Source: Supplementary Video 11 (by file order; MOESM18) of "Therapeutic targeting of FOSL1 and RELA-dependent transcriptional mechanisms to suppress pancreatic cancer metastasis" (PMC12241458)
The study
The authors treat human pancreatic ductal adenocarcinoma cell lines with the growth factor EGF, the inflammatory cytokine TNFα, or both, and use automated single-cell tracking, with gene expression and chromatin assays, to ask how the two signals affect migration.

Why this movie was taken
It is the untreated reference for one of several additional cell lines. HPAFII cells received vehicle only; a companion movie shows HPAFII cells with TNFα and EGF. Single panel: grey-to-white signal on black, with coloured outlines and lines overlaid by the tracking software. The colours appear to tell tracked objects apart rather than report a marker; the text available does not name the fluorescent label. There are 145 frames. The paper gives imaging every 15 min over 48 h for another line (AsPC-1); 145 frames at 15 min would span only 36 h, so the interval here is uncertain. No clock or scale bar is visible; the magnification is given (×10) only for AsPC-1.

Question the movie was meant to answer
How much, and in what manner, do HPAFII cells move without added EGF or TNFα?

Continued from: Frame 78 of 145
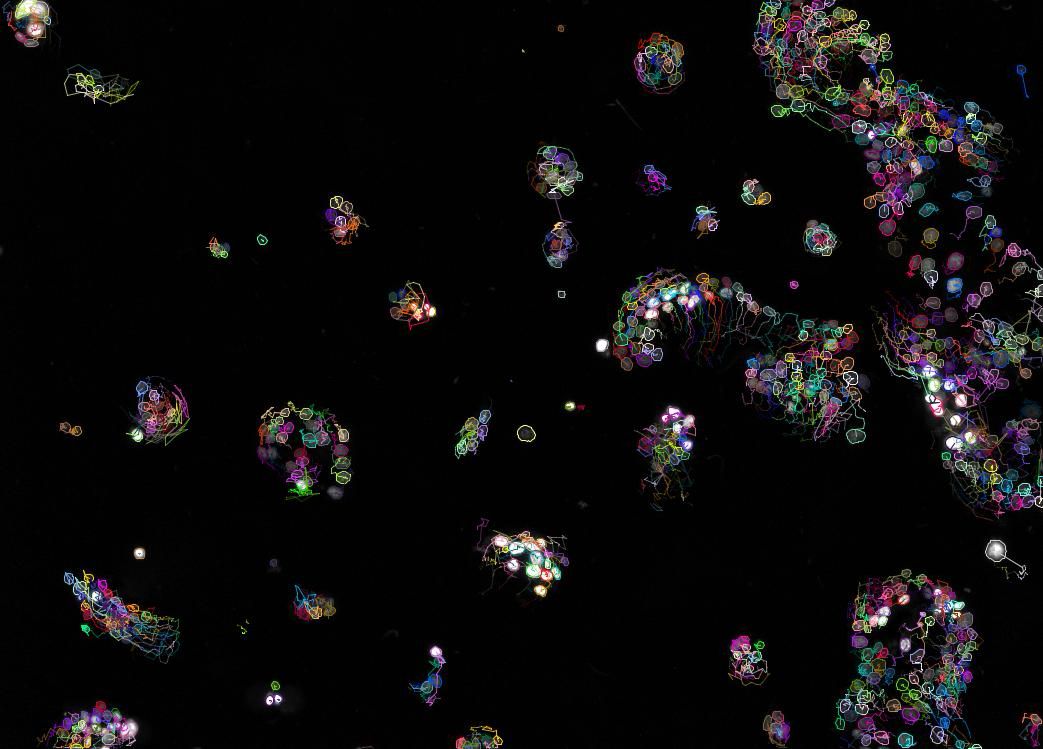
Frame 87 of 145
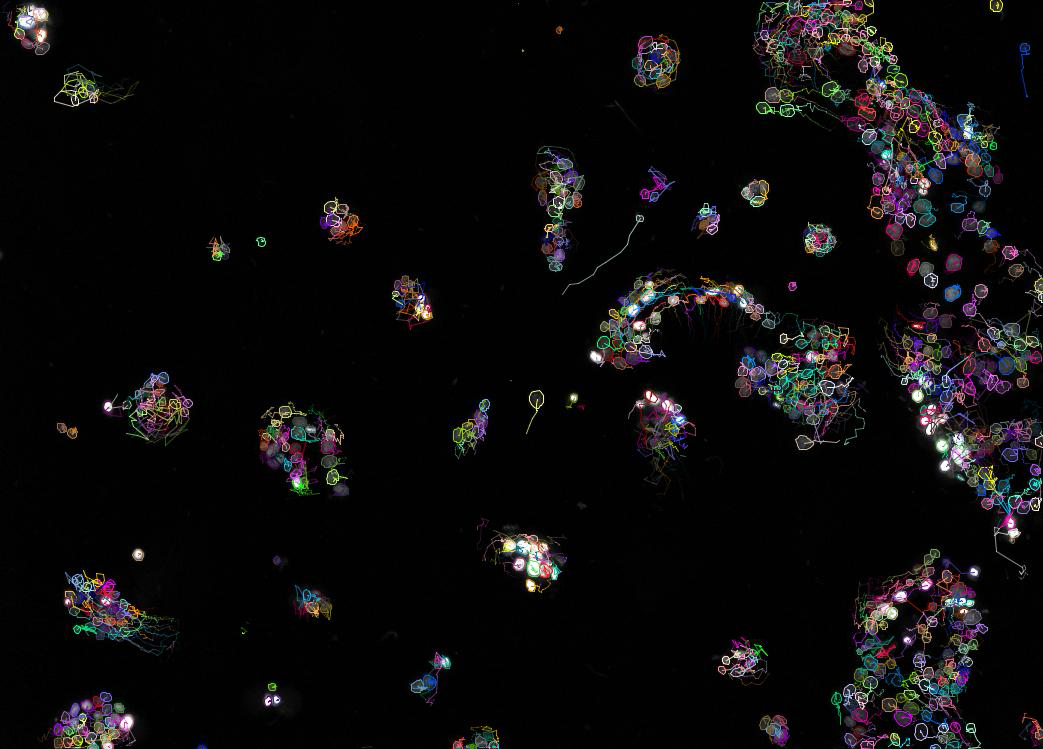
A lone untreated HPAFII cell, which appeared in open space one step earlier, now crawls up and to the right in steady increments for many nuclear diameters. It probably settled there after being dislodged, then re-established adhesion and front-rear polarity without neighbours. The large, pale isolated nucleus nearby, which appeared in the same step, instead shifts early and then stays put, so resettled cells do not all migrate.

The giant nucleus continues to the lower tip of the streaming patch, where it becomes bright, compact and lobed and is overlapped by edge nuclei. No metaphase figure or clean pair of daughters is seen. The separate bright bodies there could be lobes of one nucleus, neighbours or fragments, so mitosis and apoptosis both remain unproven.

The arched chain draws its bridge cells into a thin bright row along the outer edge, consistent with crowding under junctional tension. The two upper-central groups merge into one column. The lower-right patch, already a ring with a sparse centre, pushes part of its upper edge outward as the start of a finger.

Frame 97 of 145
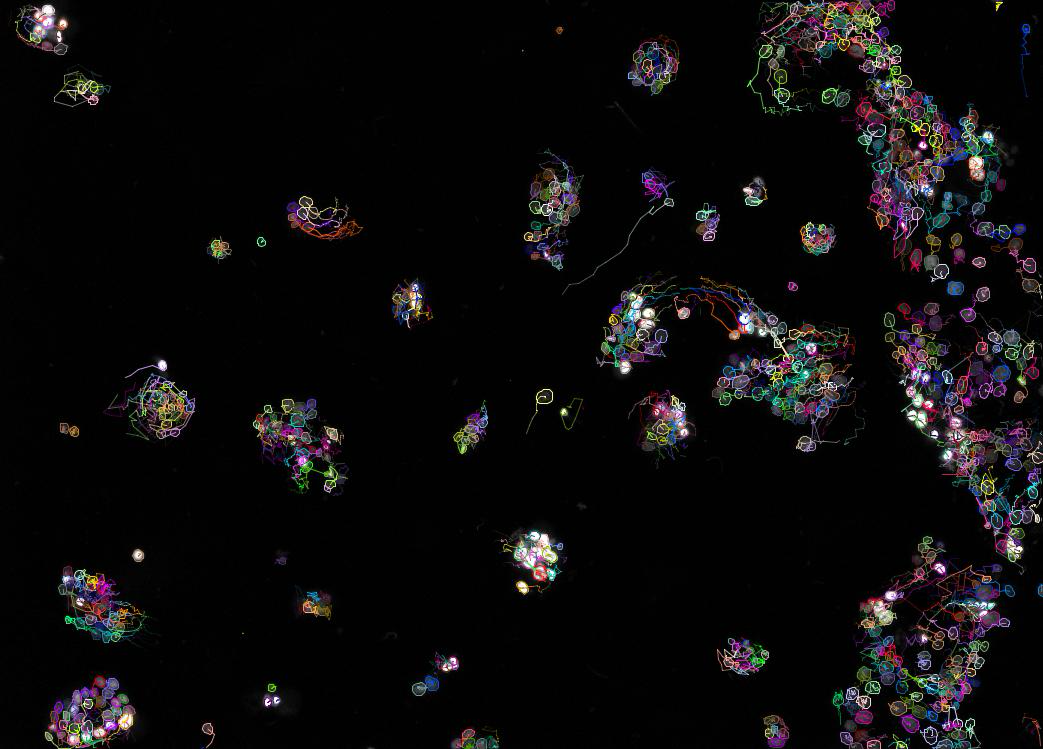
The HPAFII arched chain now gives way at its thinnest point, separating into two groups. Bridge nuclei first slide along the arch toward the right lobe, then turn down beside it, while the remaining cells gather in the left limb. By the end, one nucleus sits in an otherwise open gap. This ordered retraction fits tension from both lobes exceeding the strength of a few-cell-wide link, through junctional or substrate detachment, although an unlabelled strand of cytoplasm could still connect them. The earlier merger was therefore prolonged but reversible.

Smaller islands show other modes. In the upper left-central part of the field, one group migrates left on parallel, curving tracks. Farther left, a bright cell travels clockwise around its island's rim from the side to the top, as neighbours leave curved tracks that suggest rotation. This is the island that turned anticlockwise around frame 52, so an island can reverse its sense of rotation. The left-central island's ring closes up as its cells shift inward. The bottom-centre island compacts into a bright, round cluster.

The lone crawling cell slows as it reaches a small group, perhaps by adhering, though a stable contact is not yet shown.

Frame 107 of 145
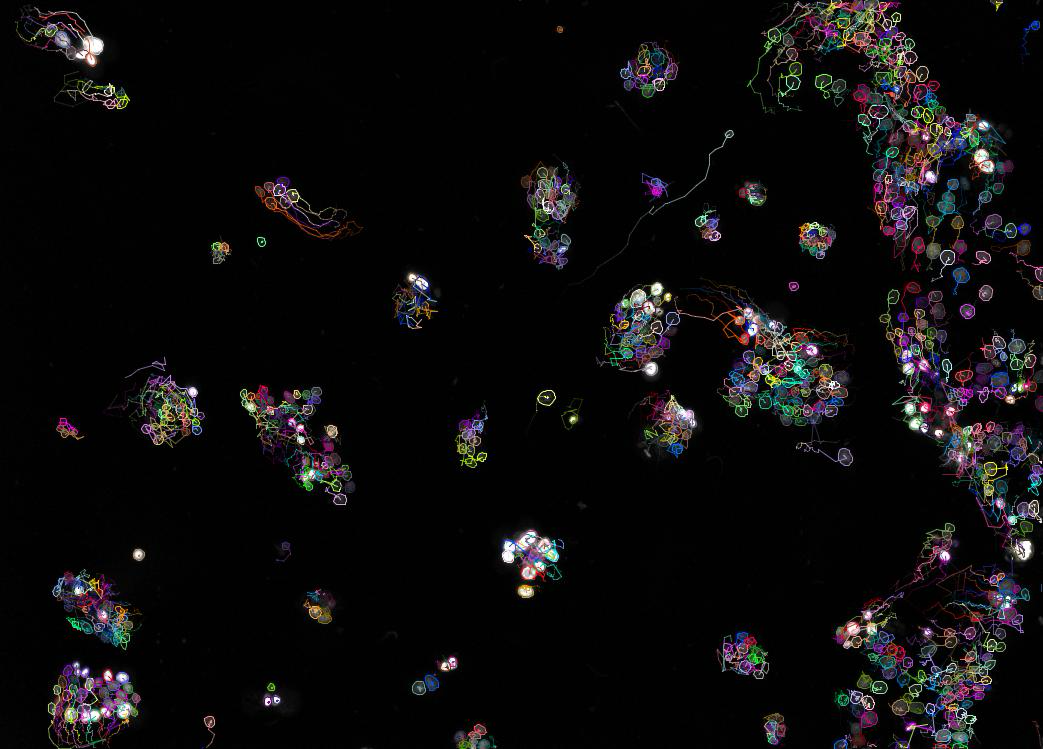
The broken HPAFII chain now completes its separation. The last cell in the gap slides into the right lobe along the path its neighbours took, while the left limb rounds into a compact oval, as expected when junctional tension minimises free edge once the link is gone. No nuclei bridge the halves, though an unlabelled strand remains possible. The left-central island, until recently a ring, stretches into a diagonal strip as cells at its two ends move apart.

The lone crawler did not adhere lastingly as I suggested: after a pause beside the small group it resumes its up-and-right course, so contact did not stop it. Another cell moves steadily away from the lower edge of the right lobe, so occasional single-cell release occurs without added EGF or TNFα.

Collective modes persist. On the left, the bright rim cell passes clockwise from its island's top to its side, supporting rotation. The leftward-moving group continues on parallel tracks, and the bottom-left island streams upward, emptying its rear. The top-left group reverses again, moving down and right.

At the tip of the streaming patch, where the giant nucleus went, one large rounded bright body now stands out. This is probably the same nucleus intact, which argues against completed division or fragmentation, although piled-up nuclei are not excluded.

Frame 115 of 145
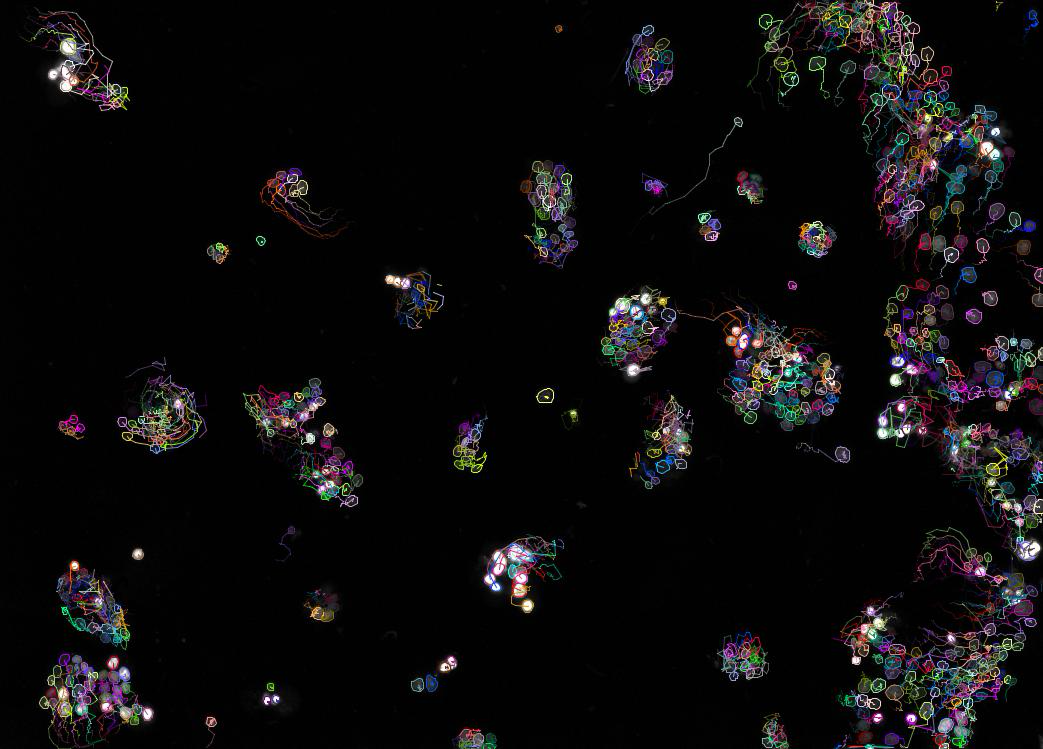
HPAFII islands that have little net movement now circulate strongly without added EGF or TNFα. The left island with the bright rim cell leaves nested circular tracks, all turning clockwise, showing whole-island rotation rather than one cell crawling around its rim. In a small island well to its upper right, bright nuclei pass the opposite way, from the top to the left side, so each island probably sets its own direction through coupled cell polarity.

Compaction also reverses. The island below the former chain spreads downward while its crowded, bright nuclei dim, supporting crowding or rounding over death. The bottom-centre island shifts down and left, its right-hand nuclei following in curved tracks. In the streaming patch, bright edge cells bulge outward within a few frames, so that margin yields rather than contracting steadily; the patch above it flows upward. The lower-right patch's upper finger arcs over to the right, deepening the notch beneath it. The left-central island continues to stretch into two lobes joined by a narrow waist.

Single-cell drive fades: the lone crawler slows, and the released cell beside the right lobe stops.

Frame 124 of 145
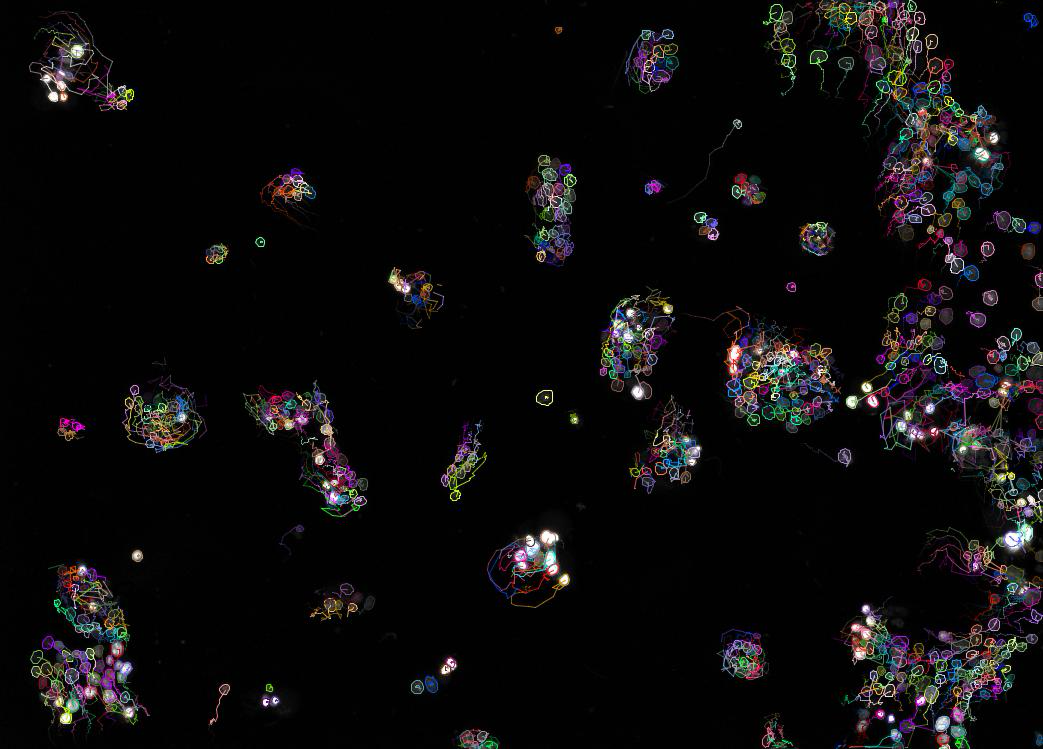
The bottom-centre HPAFII island is orbiting rather than migrating. Its bright nuclei continue down the left side, across the bottom and up the right, leaving a wide open loop, so the down-and-left shift I described earlier was one phase of a circulation. The small round island to its lower right also leaves nested curved tracks. Turning seems to be a common state of untreated islands, probably because junctions align the cells' polarity within a closed edge.

At the streaming patch, a few bright cells now break out of the formerly concave margin and advance toward the right lobe of the old chain, nearly closing the gap, quickest midway through the interval. They may be leader cells pulling followers, although contact is not yet shown. At the lower left, the bottom-left island has spread upward until its upper nuclei almost meet the island above. The right lobe packs its left-edge nuclei into a tight bright column, and the left limb, which had rounded, elongates downward. The left-central island's waist narrows to about one nucleus yet holds, unlike the chain's bridge.

The lone crawler has stopped, but a single cell near the bottom left now moves upward, so individual motility is intermittent.

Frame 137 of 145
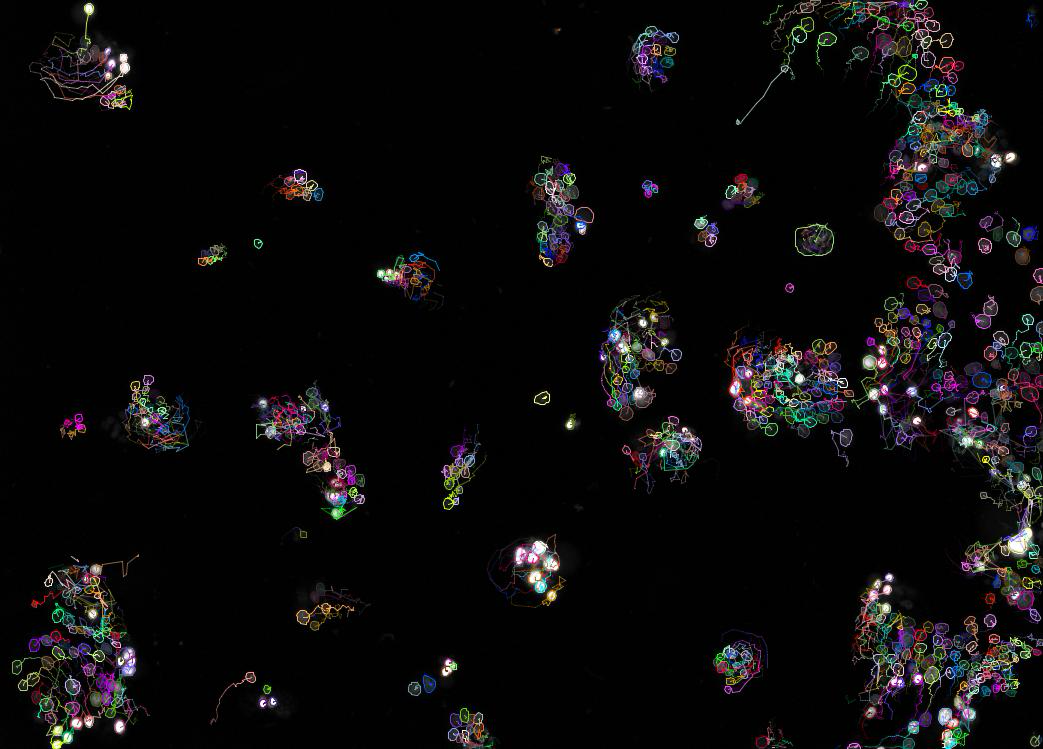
Untreated HPAFII islands are joining again. At the lower left, the bottom-left island and the one above now meet along a continuous front of nuclei, making one large patch. The streaming patch and the old chain's right lobe nearly touch, their nuclei about one diameter apart. The patch's bright front cells do not pull that gap shut, as I suggested; early in the interval they turn up along their own margin while the lobe spreads toward them. The lower tip of the streaming patch also apparently reaches the lower-right patch beside the large bright body. Contact is probable in each case, though junctions remain unseen.

Single cells also approach groups. The lone crawler, which I described as stopped, was only paused: late in the interval it restarts up and to the right and moves quickly onto ground that the tip of the upper-right patch has just left, ending two to three nuclear diameters from its nearest nucleus. The cell released from the lobe moves back to its lower edge, and the isolated cell beside the lower-left island apparently enters it. Release can be reversible, perhaps because adhesion remains competent.

The top-left group circulates, its bright nuclei sweeping from the left under the bottom to the right, whereas the bottom-centre island's orbit shrinks. In the lower-right patch, cells stream upward and extend a bright finger.

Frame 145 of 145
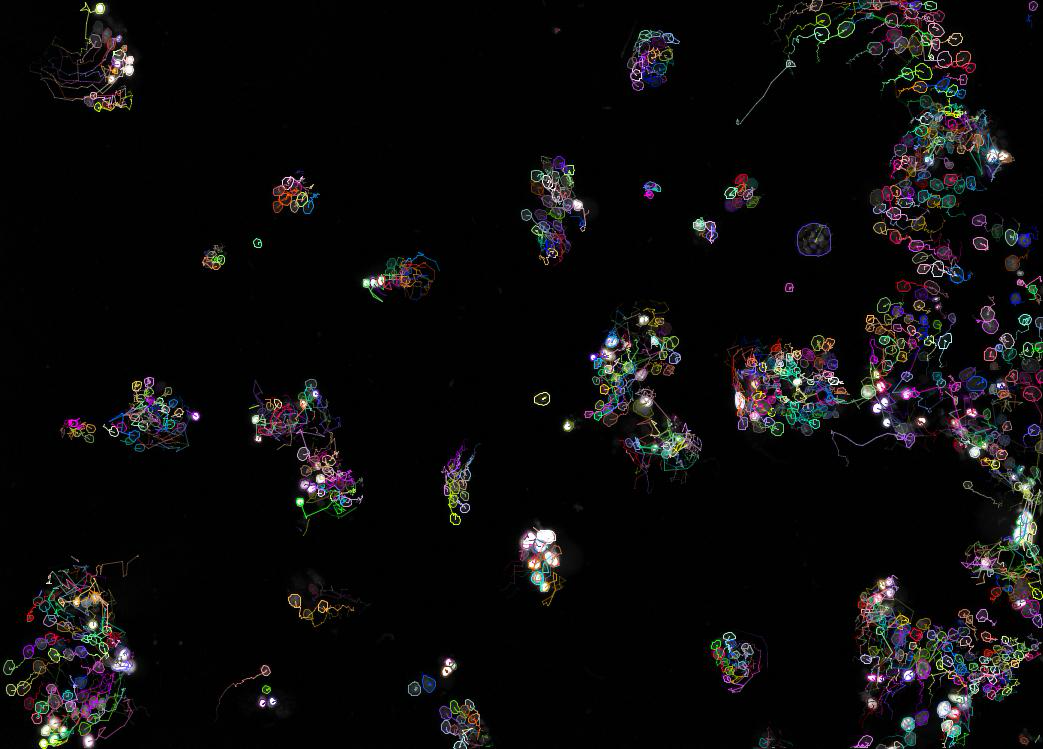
Without added EGF or TNFα, HPAFII cells keep moving to the end, exchanging members and reshaping islands with little lasting dispersal. The cell I described as returning to the right lobe does not stay: it crosses, fastest late in the interval, to the lower edge of the streaming patch, so brief release can transfer a cell between groups. The lone crawler does not join the upper-right patch: it stops just short while the patch withdraws its left tip on parallel tracks. One pale cell edges out of the streaming patch's lower margin into open space, so release continues.

Lobe and streaming patch stay nearly touching, and the merged lower-left patch stays continuous. The old chain's left limb and the island below narrow their gap, while the small elongated group left of them streams downward. The bottom-centre island stops its wide orbit and packs into a bright column, probably through contraction.

Overall, the baseline is active, mainly collective and often reversible, probably because cells can crawl yet remain adhesive. Only comparison with treated cultures can show what EGF plus TNFα changes.

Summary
HPAFII cells behave as small epithelial collectives whose islands move, fuse, rotate and contract, probably because each cell crawls while junctions share tension and direction. The label, probably nuclear, hides both junctions and protrusions.

Small islands start scattered in open space and already shift as units by frame 9. Nuclei stream along one large patch from frames 20 to 36, then its margin compacts by frame 44. A central island and its neighbours join into an arch by frame 28; the arch's bridge thins around frame 69, parts by frame 97 and is fully retracted by frame 107. A left-central ring stretches into a dumbbell from frame 97 but its waist holds. Two lower-left islands fuse between frames 124 and 132. Island rotation appears by frame 52 and is strong at frames 115 to 124. Clear divisions occur near frames 43, 49, 62 and 63. A few cells travel alone: one enters at frame 12, another appears at frame 78 and crosses open space, and one leaves the right lobe and reaches the streaming patch by frame 145. The cells remain mostly grouped at the end.

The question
This movie answers the question partly. In manner, untreated HPAFII cells are clearly motile and mainly collective: parallel streams (frame 36), sideways flow through the arch (frame 69), parallel group migration (frame 107) and circulation (frames 115 to 124). Directions often reverse, so much movement yields little net displacement. Single-cell migration is occasional and intermittent (frames 36, 107 and 145), while some isolated cells barely move from frame 1 to frame 145.

In amount, travel ranges from almost none to roughly 15 to 20 nuclear diameters for the lone crawler between frames 78 and 112. Speeds cannot be given without a scale or certain interval, and some tracks contain linking errors. Stage drift does not explain the motion. One field cannot show variability between replicates, nor any effect of EGF or TNFα; the treated companion also contains streams and swirls, so their mere presence is not specific to the untreated state.

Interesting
Separate islands rotate, some in opposite directions at the same time (frames 52 and 115), and the left island turns anticlockwise until about frame 69 but clockwise from about frame 87. In T84 colonies small round clusters also rotate in either sense, but keep it (PMC9943890). Junctions may align polarity within a closed edge, each island choosing its own direction. I am confident of the rotation, moderately of the cause. E-cadherin or α-catenin depletion, with rotation measured on micropatterned discs, would test it.

Nuclei brighten in rows along retracting or concave edges, then can dim when the island spreads (frames 36, 69 and 115). Cells may crowd and grow taller under a contractile edge; I am moderately sure, though chromatin condensation or death remains possible for some. Three-dimensional imaging with actin and caspase reporters, plus myosin inhibition, would separate these.

The giant nucleus repeatedly shrinks, brightens and re-expands (frames 28 to 69), jumps to the streaming patch (frames 78 to 80) and there becomes lobed. A large bright body, probably the same nucleus, persists at that tip from about frame 100. A weakly attached polyploid cell that never completed division is the simplest reading; my confidence is low, since neighbours overlap it. Histone, tubulin and caspase reporters, with DNA content measurement, would settle it. One ordinary nucleus stays a metaphase-like bar for about 17 frames (52 to 69) while its neighbours divide within a few, so mitotic delay also occurs without treatment.

